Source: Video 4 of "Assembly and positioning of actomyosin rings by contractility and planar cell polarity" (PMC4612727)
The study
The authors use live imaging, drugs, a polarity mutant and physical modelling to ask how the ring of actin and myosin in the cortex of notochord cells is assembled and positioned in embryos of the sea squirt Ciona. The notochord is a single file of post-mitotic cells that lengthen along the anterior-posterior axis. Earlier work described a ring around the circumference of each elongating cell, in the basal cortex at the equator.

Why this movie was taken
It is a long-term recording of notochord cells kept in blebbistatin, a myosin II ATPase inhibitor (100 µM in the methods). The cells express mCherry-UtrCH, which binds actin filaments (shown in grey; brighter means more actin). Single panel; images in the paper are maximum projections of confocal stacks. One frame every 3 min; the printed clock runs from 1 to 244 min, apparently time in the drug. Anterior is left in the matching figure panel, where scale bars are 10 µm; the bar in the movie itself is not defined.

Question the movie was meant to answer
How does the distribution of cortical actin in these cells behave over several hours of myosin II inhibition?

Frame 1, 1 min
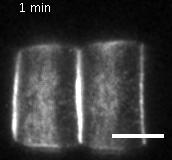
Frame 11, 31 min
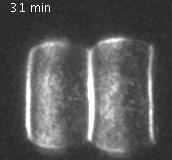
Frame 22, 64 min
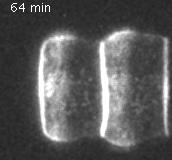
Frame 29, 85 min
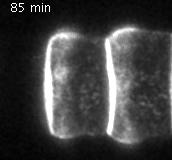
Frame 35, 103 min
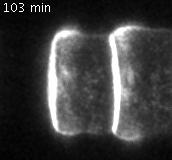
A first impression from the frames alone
Actin bands behave like repeated rounds: equatorial gathering, anterior drift or fading, then a new band. Seen: the first bands drift anteriorly in both cells over about an hour and fade. Second bands form nearer the equator, and the posterior cell's again retreats anteriorly and fades. The anterior cell then forms a third. Inference: myosin inhibition may unmask a slow cycle, perhaps repeated polymerisation in an equatorial zone coupled to anterior polarity, that contractility normally holds steady. Falling free blebbistatin could instead cause one recovery, but would not simply explain the second anterior retreat and third band. Two cells cannot establish periodicity.

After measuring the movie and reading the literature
Actin rings return repeatedly despite a myosin blocker
In two sea squirt notochord cells kept in a myosin-blocking drug, the actin ring slid to the front and faded, both cells made a second ring, and one made a third; the movie's own authors already reported this, and a regular cycle is not shown.

No periodic cycle can be demonstrated here, and one of two cells does not clearly fit the 'equatorial gathering' part of the description. The return of actin bands itself is real, and the authors already reported it.

In untreated elongating notochord cells the actin ring comes to lie at the equator. With myosin II inhibited, the first band retreats toward the anterior wall in 2 of 2 cells here and 3 of 3 cells in Videos 2 and 3. A second band forms in 2 of 2 cells here and clearly in 1 of 3 elsewhere. A third forms in 1 of 2. Display jumps do not create these events, and the two cells change at different times.

The posterior cell fits the description well. Its second band appears away from the anterior wall at about 160 minutes, then moves forward and is gone by about 223. This holds at three intensity levels and in three strips of the cell, and the retreat is 1.7-3.0 times faster than the first. The anterior cell is ambiguous. Its second band begins anteriorly at a low intensity level, almost simultaneously at half level, and in the opposite order at a high level. Its loss is rapid, with only a short anterior retreat. Its third band appears nearly everywhere at once in a distorted cell, and the movie ends before drift could be seen.

Cause is untested. Renewed actin accumulation with an anterior bias is the most likely account (inferred). Partial drug loss could contribute, although the anterior cell does not lengthen as washed cells do. Roll is not excluded: the posterior cell's anterior signal sweeps across rows, and texture tracking was too weak to decide. Late distortion may account for the abrupt second loss and the broad third band. Polymerisation in an equatorial zone, RhoA and drug level were not imaged.

The source paper contains the finding. It has a section on additional rings, labels rings 1, 2 and 3 from this movie in Figure 2J, gives their times as 151 and 238 minutes, measures first and second rings in several cells, and discusses 'complex oscillations of the cortex'. Its talin figure shows an adhesion protein left at the equator after 60 minutes of drug, which fits its suggestion that adhesion matters but was not examined for later rings. Its modelling figures that I opened cover one shift only.

What remains is small: a measured faster second retreat in one cell, partly covered by the paper's shorter dwell time, and a hint that neighbouring cells rebuild rings differently. That hint depends on the chosen intensity level.

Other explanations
1. Partial loss of active drug. For: the methods I read mention no replenishment; washout returns the ring from the anterior edge; the anterior cell's fixed-threshold front moves backward. Against: that cell does not lengthen (mid rows 62-65 px to about 160 min), whereas washed cells do; the backward order depends on the level chosen; the posterior second ring retreats again. Sole cause about 0.2; contributor about 0.35. Needs a drug measurement or replenishment; cannot be run.
2. Roll of one incomplete band. For: the second band is weak on the upper side of the anterior cell; posterior-cell anterior signal sweeps lower to upper rows at about 150-210 min. Anterior-cell second loss is later in rows 45-65 than below. Against: most onsets differ by 0-9 min between row strips. Texture tracking was too weak to decide (window-median correlation 0.33-0.60; a shifted-image control was recovered); the anterior cell's net upward shift at 28-82 min may be tissue drift. About 0.1-0.15; needs full-circumference imaging.
3. Late tissue distortion. For: tilting walls, spikes, lower-row cell length 65 to about 45 px by about 181 min. Could explain the anterior cell's abrupt second loss and broad third band; about 0.35 for those two events.
4. Display scaling or bleaching: rejected as main cause, although scaling did affect fine timing.

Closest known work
PMC4612727 (opened): the source; same movie, same second and third rings, same word 'oscillations'. It does not propose repeated equatorial polymerisation specifically. Nothing in the core observation is new.
PMC3913557 (opened, passages): earlier Ciona ring paper; normal actin and myosin flow is 'continuous without oscillation', a contrast with the drug state.
PMC13042197 (opened, passages): para-aminoblebbistatin also shifts the Ciona ring anteriorly; the repeated detachments in it (0.35 per min) are faster and contraction-driven, so a different process.
PMC7661463 (opened, passages): review repeating the tug-of-war; no recurrent rings in the passages returned.
PMC5354522 (abstract only): RhoA pacemaker in worm zygote; a lead only.
PMC4886532 (abstract only): blebbistatin is poorly soluble above 10 uM and blue-light sensitive; relevant to drug loss.

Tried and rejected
My own first reading, that the anterior cell's second band grows anterior-to-posterior and then dissolves purely in place, did not survive the gain-corrected, multi-level test: the onset order reverses at the 70% level, and a short retreat appears at high level and in upper rows. An uncorrected speed ratio of 3.6 is replaced by 1.7-3.0. The fixed-threshold front in the anterior cell is unusable after about 214 min (it locks on the posterior wall). Video 3 half-front values near 0.86 are the wall, not a ring. Texture tracking for roll was too weak. Raw kymographs were confounded by drift and display jumps. No period was estimated: too few repeats.

